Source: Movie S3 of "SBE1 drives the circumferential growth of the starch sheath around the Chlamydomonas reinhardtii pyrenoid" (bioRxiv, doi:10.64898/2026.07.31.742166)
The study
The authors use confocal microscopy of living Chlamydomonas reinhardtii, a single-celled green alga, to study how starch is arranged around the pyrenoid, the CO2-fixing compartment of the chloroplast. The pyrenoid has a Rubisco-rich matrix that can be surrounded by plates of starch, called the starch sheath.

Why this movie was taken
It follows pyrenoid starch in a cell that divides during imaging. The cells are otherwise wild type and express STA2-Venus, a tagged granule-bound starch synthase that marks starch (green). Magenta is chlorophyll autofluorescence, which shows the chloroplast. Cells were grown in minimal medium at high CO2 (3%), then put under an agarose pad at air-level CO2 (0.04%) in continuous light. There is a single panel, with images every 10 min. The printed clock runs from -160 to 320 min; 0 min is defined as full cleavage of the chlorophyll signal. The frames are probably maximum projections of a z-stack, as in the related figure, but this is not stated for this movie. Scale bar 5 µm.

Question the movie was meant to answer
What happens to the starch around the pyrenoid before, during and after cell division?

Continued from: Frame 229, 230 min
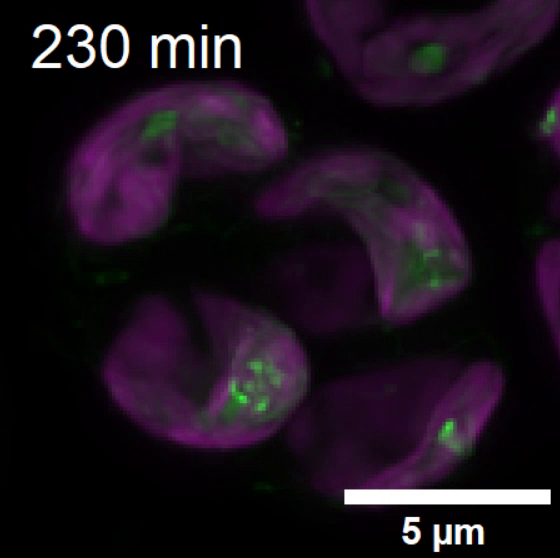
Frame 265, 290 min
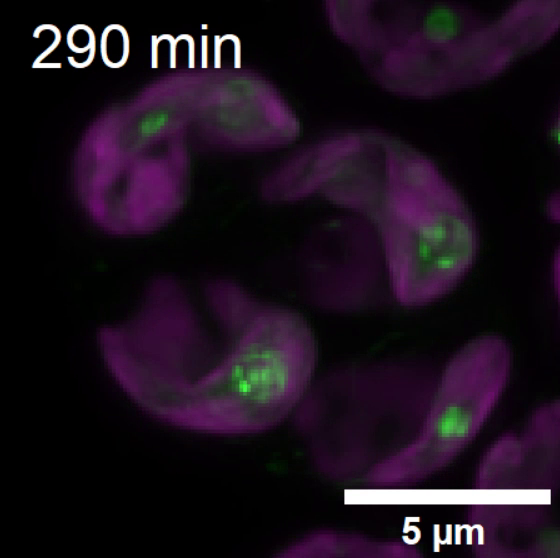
Starch is now being assembled around probable new pyrenoids in at least three of the four chloroplasts, as many small pieces rather than one inherited shell. The sister's leading half changes most: small STA2-Venus spots at 240–250 min flank a round dim area, brighten by 270 min, and by 280–290 min join into a segmented, nearly closed outline about 1.2 µm across. Starch nucleating on a re-formed matrix fits best, though Rubisco is unlabelled.

In the faintest half, a dimmer rim grows out from the two bright lobes and by 280 min curves around a dark centre, although the body reads as rounded and filled at 290 min, perhaps because it has turned. Its two lobes were therefore probably the thick side of an early sheath. In the bent-rod descendant, the dots first line up as a loose chain, then by 290 min fill into a rounded, finely divided cluster about 1.3 µm across. The neighbour's compact body does not brighten in parallel, arguing against focus alone.

In the other plate-bearing descendant, spots appear in the lobe away from the block from about 250 min, and a faint round mesh about 1 µm wide there could mark its pyrenoid. The block itself keeps its place, size range and brightness, as starch or an eyespot could. No sheath is fully closed.

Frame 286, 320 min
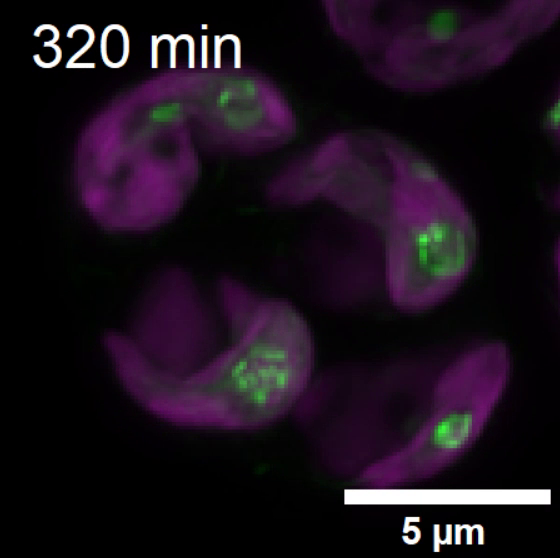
New starch sheaths are now taking shape around probable pyrenoids in all four chloroplasts. In the sister's leading half, the segmented outline about 1.2 µm across persists through every time point to 320 min while its STA2-Venus signal nearly doubles, so it is a lasting sheath being filled in. The faintest half again shows a dark centre from 300 min and holds a ring about 0.9 µm wide, thicker on the side where its two lobes lay.

In the bent-rod descendant, the filled cluster resolves into short segments, probably small plates over a matrix. The other plate-bearing descendant gains bright pieces on the rim of its faint mesh, mostly by 320 min, supporting a pyrenoid there. Its block stays apart in the other lobe, perhaps as stromal starch, or as an eyespot, since it is smooth, single and away from the sheath.

Similar assembly in chloroplasts with very different inheritance argues that sheaths here are rebuilt piecemeal, mostly from new starch, although reuse of fragments remains possible. Rubisco is unlabelled, and the outlines remain uneven.

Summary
The pyrenoid concentrates Rubisco, and starch plates around it are thought to limit CO2 leakage when CO2 is scarce. After the shift to air-level CO2, this cell held one STA2-Venus-marked sheath about 1.7 µm across (-160 min). Its signal rose by roughly 60% to a peak at -60 to -40 min, while stromal puncta declined. Its rim grew patchy at -10 min. As the chloroplast cleaved (0–20 min), the plates scattered, and nearly all the bright ones entered one daughter. They became fewer, smaller and dimmer by 50 min, probably through starch breakdown. A second cleavage, complete by 80 min, made four chloroplasts and shared the remnants; compact STA2-Venus was then about a sixth of its level at 0 min. For about two hours STA2-Venus formed patches, streaks and spots, many of them transient. Discrete pieces then accumulated, from 180 min in one chloroplast and most clearly after 200 min, and by 280–320 min partial sheaths or plate clusters marked a probable pyrenoid in each chloroplast. In other cells the matrix dissolves before each chloroplast division and re-condenses after it (PMC13086578); Rubisco was unlabelled here, so this is inferred.

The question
The sheath grows and persists until shortly before cleavage, comes apart as the chloroplast divides, and is rebuilt piece by piece in the daughters. The movie answers this partly: the visible sequence is clear, but its chemistry is not. The frames at -160 to -40 min show the sheath and its growth, -10 to 10 min its loosening and scattering, 20–80 min the loss of plates, and 180–320 min rebuilding. Intact inheritance is ruled out for this cell, and chloroplasts that received few bright plates still built sheaths. STA2-Venus cannot separate starch breakdown from STA2 release, or new starch from reused fragments. One cell cannot show how general this is: in another movie of this study (Movie S2), daughters of one cell kept bright plates through division and had compact sheaths by about 135–195 min, so heavy plate loss is not universal.

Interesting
1. STA2-Venus gathered in a rimless patch in the sister's leading half from 90 min, and a segmented outline appeared at the same lobe end by 280–290 min. STA2 may collect at a re-forming matrix before plates are visible. Moderate confidence. Image STA2-Venus with tagged Rubisco and an independent starch marker, then check by electron microscopy.

2. First-division inheritance was strongly unequal, yet all four chloroplasts began rebuilding by 320 min, and the two poorest in plates formed the clearest outlines. Local assembly may make sheath recovery largely independent of inherited plates. The inequality is clear, the independence tentative. Compare inheritance with time to sheath closure across many divisions, and photoconvert old STA2 to follow its reuse.

3. One descendant kept a smooth block of steady brightness in one lobe while a partial sheath formed in the other, and the sister's leading half had a dim round body apart from its sheath. These may be starch left outside the sheath, but new eyespots are an alternative: the neighbour has a smooth body about 0.9 by 0.5 µm at the outer edge of its chloroplast, as do daughters in Movie S2, and eyespots form anew each cell cycle (PMC3276157). Low confidence. Image untagged cells under the same settings, and use an eyespot marker and a starch stain.

